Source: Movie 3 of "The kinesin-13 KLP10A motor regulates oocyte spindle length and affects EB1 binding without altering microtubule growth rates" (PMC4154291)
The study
The authors reduce KLP10A in Drosophila females by RNAi or a P-element mutant, and study meiosis I spindles, cortical microtubules and EB1 in live oocytes.

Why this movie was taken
It is one of two example photobleaching assays, on late stage 13 oocyte meiosis I spindles. It is probably the wild-type one (Movie 3), but the frames carry no label and the file number could also mean klp10A RNAi knockdown (Movie 4). The grey signal is EB1-GFP, which marks microtubules, mainly growing plus ends. The white circle probably marks the bleach spot (radius 1 or 0.5 µm in the assays; which one is not stated). The assay has three prebleach images, four bleach scans in the spot, then 297 images about 122 ms apart; the 300 frames fit this. No clock or scale bar is printed. The image fills only the top left; the rest is blank.

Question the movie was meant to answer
How does EB1-GFP fluorescence in the circled region and the rest of the spindle behave over time after bleaching?

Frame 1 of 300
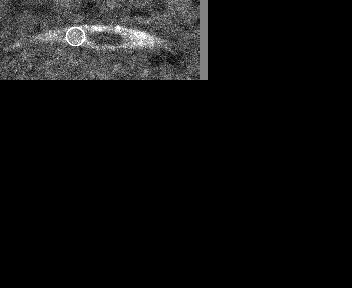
The oocyte has built a bipolar meiosis I spindle, which appears as a long, tapering structure enriched in EB1-GFP. Its two side bundles pass around a dark, signal-poor centre, probably the karyosome, the compact mass of meiotic chromosomes, which is unlabelled and excludes microtubules. In other work, Drosophila oocyte spindles assemble without centrosomes: microtubules form around the chromosomes, and motors and crosslinkers bundle them and focus the poles. EB1 binds mainly near growing plus ends, staying only briefly before returning to the cytoplasm. The broad label along both bundles therefore suggests many growing ends throughout the spindle, blurred together, perhaps with some weaker lattice binding. The haze outside is consistent with a soluble EB1-GFP pool, on top of camera noise.

By the assay's schedule this is a prebleach image. The circle lies where the two bundles converge just poleward of the presumed karyosome, so it samples one half-spindle. It is well labelled, only about 15% below the average of the opposite half next to the karyosome. Bleaching will destroy GFP fluorescence there without necessarily removing EB1 or microtubules. Recovery will then report unbleached EB1 arriving, through exchange with the soluble pool and the growth of new plus ends. KLP10A, a microtubule depolymerase, could alter that turnover, but the frame does not reveal the genotype.

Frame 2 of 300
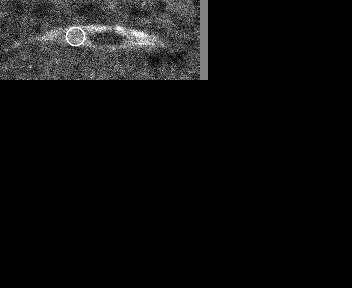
The spindle keeps its arrangement of EB1-GFP, with both bundles still curving around the presumed karyosome and the half away from the circle somewhat more strongly labelled. Its brightness, however, has already fallen by roughly 10% in one image. The circle, the opposite half and the cytoplasm all lose a similar share, so this is probably imaging-induced loss of GFP fluorescence rather than EB1 leaving the microtubules. The bundle on one side of the karyosome looks fainter and the grain within the bright half is rearranged, but beyond the general fall these differences are little larger than noise.

A stable outline does not mean static molecules. In HeLa cells, EB1-GFP on growing ends exchanges with a half-time of about a quarter of a second (PMC4791250). If prebleach images are also about 122 ms apart, a microtubule growing at typical rates would add only tens of nanometres, too little to resolve here.

The circle fades only as much as the rest, with no sign of targeted bleaching.

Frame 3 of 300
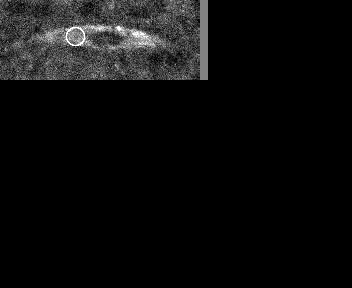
The spindle keeps its structure in what should be the last prebleach image, but its EB1-GFP is still fading slowly. Over the three images the circle and the opposite half each lose about 12% and the cytoplasm slightly more. That parallel loss points to imaging-induced bleaching, with the share of EB1 on the spindle little changed. The bundle that looked faint beside the presumed karyosome can be followed again along much of its edge, which favours noise over microtubule loss. A compact EB1-rich spot on the opposite bundle, near the start of the more strongly labelled half-spindle, is present in both images. It is therefore probably real structure, perhaps a place where many growing ends overlap, though single ends cannot be resolved.

Individual EB1 molecules are presumably still binding and leaving, with arrivals balancing departures, so the total hides the exchange. Bleaching is needed to expose it. These images give a baseline, best read as the circle relative to the opposite half or to the cytoplasm, because the absolute signal is not steady.

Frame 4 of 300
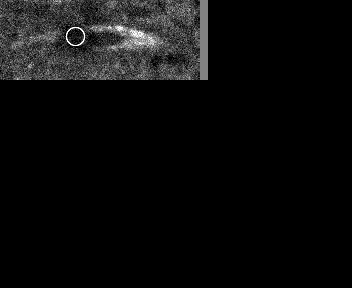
The spindle has lost EB1-GFP fluorescence in and around the circle, so this is the first image after the bleach scans. The loss is photochemical: the laser has destroyed the GFP, while EB1 and the microtubules probably remain. The half-spindle beyond the karyosome supports this, keeping its bright bundles and its compact EB1-rich spot in place, so the spindle has not collapsed.

The darkening reaches well past the circle, into the nearby ends of both bundles, the adjacent part of the bleached half and the surrounding cytoplasm. Stray laser light probably contributes, and so could mobile EB1: soluble molecules diffuse through the beam during the scans, and bound ones exchange with that depleted pool. A single image cannot separate these. The dark zone now merges with the presumed karyosome, but this is lost label rather than chromosome movement. Weak signal survives toward the pole of the bleached half. Recovery is not yet visible.

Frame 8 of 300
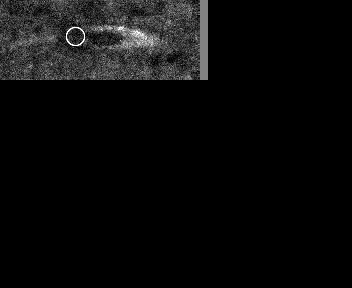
EB1-GFP starts to return to the bleached circle within the first half second. The circle brightens step by step, regaining about an eighth of what it lost, although it is still darker than the cytoplasm around it and shows no bundle. A faint haze also returns between the circle and the presumed karyosome over several images, so the dark oval can be made out again. Diffusion of unbleached soluble EB1 would explain this early, unstructured return; rebinding should restore the bundles themselves.

Just outside the circle the trend is the opposite. The bundle toward the bleached pole and the karyosome flank nearest the circle each lose about 15%, more than the roughly 9% lost by the cytoplasm. Bound fluorescent EB1 there is probably exchanging with neighbours bleached moments before. The unbleached half keeps its shape and its compact EB1-rich spot, so the microtubule scaffold is intact, and it dims by about 10%, little more than imaging-induced bleaching alone would give. Bleached EB1 presumably still occupies sites in the circle, unseen.

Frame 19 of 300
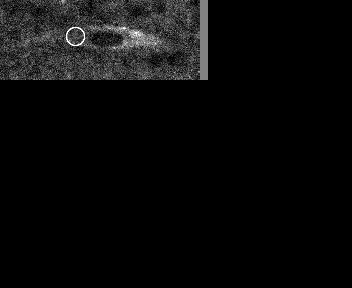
EB1-GFP is now returning to microtubules in the bleached half-spindle. Over about 1.3 seconds the circle climbs from below the cytoplasm to slightly above the cytoplasm on either side of it. Soluble EB1 alone would only level it with its surroundings, so part of this signal is probably rebound to microtubules that survived the bleach. No bright bundle crosses the circle yet, but a faint one runs from its edge along one side of the karyosome, whose dark oval is outlined almost all round. New plus-end growth could contribute, but single ends are unresolved. The return is partial: the circle holds about half the brightness of the opposite half, compared with nearly nine tenths before bleaching.

The track just poleward of the circle has stopped fading and holds its level, which suggests the bleached molecules there are being replaced. The unbleached half dims only slightly more than the cytoplasm, so imaging-induced bleaching accounts for much of it. Its compact EB1-rich spot persists on the karyosome's shoulder and has begun to edge away from the circle.

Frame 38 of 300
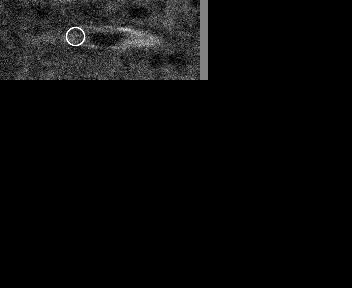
Fluorescent EB1 continues to rebind in the bleached half-spindle, and the return now follows the microtubules. Over about 2.3 seconds the circle rises by roughly a fifth and ends clearly brighter than the cytoplasm on either side. Both bundles can be followed from the karyosome's flanks to the circle's edge. An even haze of soluble EB1 would not give this excess, which suggests binding to a surviving scaffold, whether at existing ends or newly growing ones. The region is still dimmer than the opposite half.

That unbleached half loses about 12% while the cytoplasm loses only a few per cent. Imaging-induced bleaching alone is therefore a poor explanation; exchange of its bound EB1 with a pool that now contains bleached molecules fits better, or focus may have changed slightly. Its brightest patch poleward of the karyosome also evens out.

The compact EB1-rich spot moves along its bundle around the karyosome's shoulder, away from the circle, at about 0.1 to 0.2 µm/s depending on spot radius. Microtubule plus ends growing past the chromosomes toward the far pole would carry EB1 this way.

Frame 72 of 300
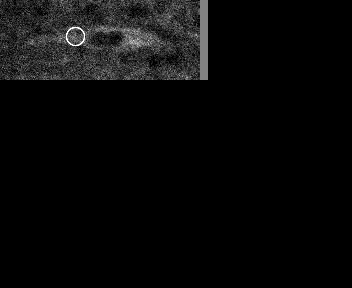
The bleached half-spindle is still regaining EB1-GFP, but more slowly. Over about 4 seconds the circle gains about a tenth, while the cytoplasm and the unbleached half both dim. Relative to the cytoplasm it rises from about 1.3 to 1.5 times, approaching the 1.8 of the prebleach images. Arrivals therefore still exceed departures slightly, and a faint streak continues through the region toward the pole.

In the unbleached half, the compact EB1-rich spot keeps shifting around the karyosome's shoulder for about the first 2 to 3 seconds, then spreads and is lost, while the bundle beneath it remains. A lasting structure would not travel, so the spot was probably a group of growing plus ends; they may then have stopped growing, dispersed or left the focal plane. The bundle on the other side of the karyosome becomes gradually fainter near its middle, which could be fewer growing ends or a slight change of focus.

The two halves are less unequal, through both the gain in the circle and the dimming of the other half. The spindle outline and dark karyosome persist, so the scaffold appears intact.

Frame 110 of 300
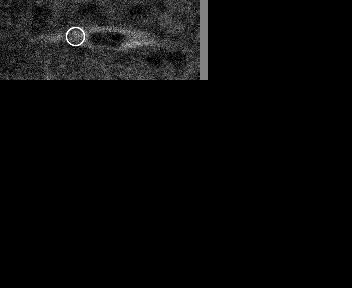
EB1-GFP in the bleached half-spindle has come close to its earlier share of the spindle's signal. Over about 4.6 seconds the circle's own brightness hardly changes, but the cytoplasm and the unbleached half keep fading, so the circle now holds about nine tenths of the other half's brightness, as it did before bleaching. The apparent plateau is thus slow continued replacement offset by imaging-induced bleaching.

Along the fibre running poleward from the circle, label declines near the pole and builds up close to the circle. An EB1-rich stretch advances along this fibre toward the circle through the interval, as plus ends growing from the pole side toward the chromosomes would.

In the unbleached half, the broad signal beyond the karyosome narrows in the latest image into a band along one bundle. Growing ends may be clustering there, as in the earlier compact spot, but one image cannot exclude noise or a small focus change.

The faint karyosome flank changes little and can still be traced in places, so its microtubules probably persist. The remaining inequality between the halves matches the prebleach difference and is no evidence of incomplete recovery.

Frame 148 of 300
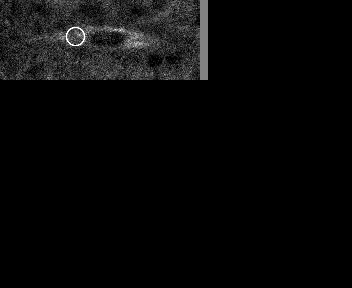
Both half-spindles now show EB1 moving toward the chromosomes. Just poleward of the circle, an EB1-rich patch continues along the microtubule track throughout these 4.6 seconds until it reaches the circle's edge. Its speed is about 0.15 to 0.3 µm/s, depending on the spot radius. In the unbleached half, the band along one bundle gathers into a patch that slides back toward the karyosome from about the middle of the interval, at about 0.1 to 0.2 µm/s. Because the two patches approach each other, drift of the whole spindle cannot explain them. Plus ends growing from each pole side toward the equator would, and the rates are within typical microtubule growth. Each patch is probably a group of ends rather than a single one.

The circle itself flickers around one level and stays at about nine tenths of the other half's brightness, so binding and release there look balanced.

The bundle on the faint side of the karyosome fades further across several images, while the opposite one stays labelled. A slight focal tilt or fewer growing ends on that side would both do this.

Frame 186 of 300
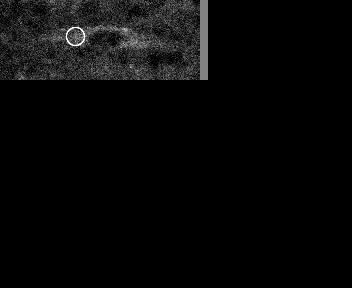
EB1 keeps flowing toward the chromosomes in the unbleached half-spindle. Over the first 3 seconds or so its patch slides up against the edge of the karyosome at about 0.1 to 0.2 µm/s, then slows there and weakens. At the same time a fainter stretch of label moves the other way, toward the far pole. Opposite movements within one half suggest that its microtubules are of mixed polarity, with some plus ends growing toward the equator and others away from it. The paper's legend for its wild-type EB1 movie likewise reports particles moving both ways.

The patch that had reached the circle's poleward edge fades there. Label then gathers in the karyosome side of the circle, but a single spot cannot be followed across it. Overall the circle is steady or slightly brighter, while the unbleached half loses about a tenth, more than the cytoplasm does. The two sides therefore become equal. Because the prebleach ratio has been reached and passed, this now reflects redistribution or focus as well as recovery.

The bundle arching over one karyosome flank stays labelled throughout, while the other flank stays faint, so that asymmetry persists.

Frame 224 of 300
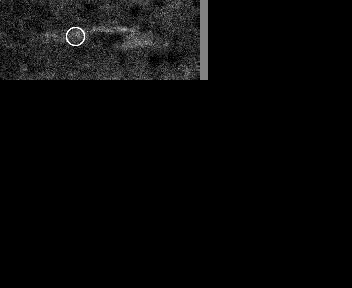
The circled region is now as strongly labelled as the unbleached half, or slightly more so. Over about 4.6 seconds EB1-GFP in the circle flickers around one level and the other half hardly dims, so binding and release look balanced on both sides of the chromosomes. Most of the exchangeable EB1 in the circle has probably turned over already, with no sign of a slow fraction holding it back. On the track toward the pole, another faint EB1-rich stretch advances toward the circle, as the earlier one did, which fits renewed plus-end growth toward the chromosomes.

The clearest change is along the labelled karyosome flank, where the bundle sharpens through most of the interval into a straighter, narrower line. An EB1-rich stretch forms on it near the unbleached half and begins to edge toward that half. More growing ends are probably gathering there, though the bundle may also be settling into focus. The opposite flank stays faint, so the karyosome's dark area blends into the cytoplasm on that side; this need not be chromosome movement.

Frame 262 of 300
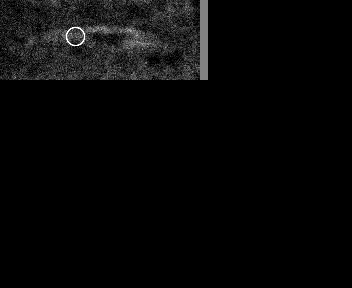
The circled region loses some EB1-GFP, falling about 15% early in these 4.6 seconds and staying low, while the unbleached half and the cytoplasm hold nearly steady. Bleaching by imaging would have dimmed all of them. Fewer growing ends in the circle, or a small focus change there, fits better. Just poleward of it a faint EB1 patch moves up to the circle's edge, probably another group of ends growing toward the chromosomes.

The microtubules on the karyosome side gain label: along the well-labelled flank, the stretch nearest the circle fills in until the bundle runs almost to its edge. This suggests more EB1-bearing ends there, or that part of the bundle coming into focus.

At the bundle's other end, the EB1-rich stretch shifts steadily away from the circle, around the karyosome's shoulder into the unbleached half. At roughly 0.1 to 0.2 µm/s, depending on spot radius, a group of plus ends growing toward the far pole would explain it. In that half, the broad patch resolves toward two strands with a dimmer middle.

The opposite flank reappears as a faint line, mainly near the circle. Its microtubules therefore probably persisted, and their earlier faintness more likely reflected low EB1 occupancy or focus.

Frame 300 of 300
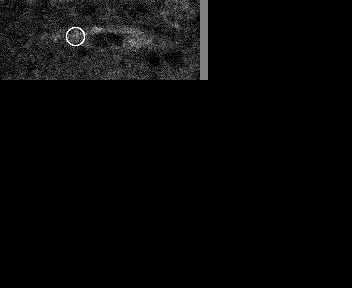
EB1-GFP returns to the circled region, which regains most of its recent loss from about 1.5 seconds into this last 4.6-second stretch and stays bright to the end. The label appears first toward the circle's poleward side and then shifts toward the karyosome side. A group of growing ends crossing the circle toward the chromosomes would do this, though the signal is too weak to be sure. The dip was therefore temporary, not lasting loss of microtubules.

In the unbleached half, the two strands give way to a broad EB1 patch near the karyosome. The EB1-rich stretch on the karyosome's shoulder fades within about 1.5 seconds, as expected if its ends stop growing or disperse. The well-labelled flank stays continuous and ends with a new patch near the circle. The opposite flank can be followed for roughly 2 seconds before it blurs, again suggesting persistent microtubules with low EB1 occupancy or slight focus changes.

Over the whole movie, the circle regained its prebleach brightness relative to the other half, mostly within a few seconds, on a spindle that kept its shape for about 36 seconds. Rapid EB1 turnover on a surviving scaffold fits this. Any KLP10A effect needs corrected curves from many spindles of both genotypes.

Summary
The oocyte's bipolar meiosis I spindle carries EB1-GFP along microtubule bundles that run around a dark centre, presumably the karyosome. In HeLa cells, EB1-GFP on growing ends exchanges with a half-time of about 0.25 s (PMC4791250).

At about 122 ms per frame, bleaching removes about 80% of the circle's signal by frame 4 and darkens its surroundings, while the other half-spindle keeps its label. Recovery starts at once: the circle brightens over the first 0.5 s, exceeds the cytoplasm beside it by 1.8 s (frame 19), and by about 4 s (frame 38) is clearly brighter, with bundles traceable to its edge. Fluorescent EB1 has therefore probably diffused in and rebound to surviving or newly growing microtubules. Absolute brightness levels off from about 8 s (frame 72), but relative to the fading cytoplasm and other half it rises until about 13 s (frame 110). It later dips by about 15% (around frames 228–275) and returns.

The unbleached half dims until about 25 s (frame 205) and then holds steady. The cytoplasm also loses over 40% across the movie, so imaging-induced bleaching contributes. Spindle shape persists.

Meanwhile EB1-rich patches travel along the bundles at about 0.1 to 0.3 µm/s, depending on the spot radius, some toward the chromosomes and some away.

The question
The movie answers this for one spindle. EB1-GFP in the circle is lost at frame 4 and, measured against the cytoplasm or the other half, returns with a half-time of about 2 s. It regains its prebleach level relative to the other half (about 0.87) by around frame 110 and ends near 1. Its final absolute level is only about 60% of the last prebleach image, but the other half has fallen similarly, so there is no sign of a substantial immobile fraction. Some of this equalising comes from the other half losing label, partly through exchange with bleached molecules. Elsewhere, the spindle keeps its shape while EB1 dims and redistributes (compare frames 4, 72, 186 and 300). Fast EB1 exchange on a persistent scaffold fits best.

The curve cannot separate diffusion from binding. The supplement order makes this probably the wild-type movie, though the frames do not show it. The other FRAP movie, probably the knockdown, also recovers most of its signal within seconds; one spindle each cannot show a KLP10A effect.

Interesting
1. The half-spindles carried unequal EB1 before bleaching (frame 1), by about 15%, and the difference is gone by the end. Growing ends may fluctuate between halves, or the spindle may be tilted. The inequality is clear; its cause is uncertain. Z-stacks with tubulin and EB1 labels in many spindles would test this.

2. EB1 patches move in both directions: around the karyosome's shoulder away from the circle (frames 1–60 and 200–270), toward the circle along its poleward track (frames 78–150), and toward the karyosome in the other half (frames 130–185). Groups of growing plus ends on microtubules of mixed polarity would do this, and the paper's legends report EB1 particles moving both poleward and equatorward. Confidence is moderate to high for movement and moderate for the cause. Faster, higher-signal comet tracking would test it. Reducing augmin, needed for full microtubule assembly near the poles (PMC3681601), or Subito, which recruits the nucleator at the equator (PMC6168254), could show where the ends start.

3. The dark centre becomes two-lobed, with a faint brighter bridge present on average from about frame 56 to 224 and less clearly later. Chromosomes might be partly separated within the karyosome, with microtubules between them. The bridge is too persistent for noise, but a bundle crossing above or below the focal plane could produce it, so confidence in the cause is low. A histone marker and z-stacks would decide.

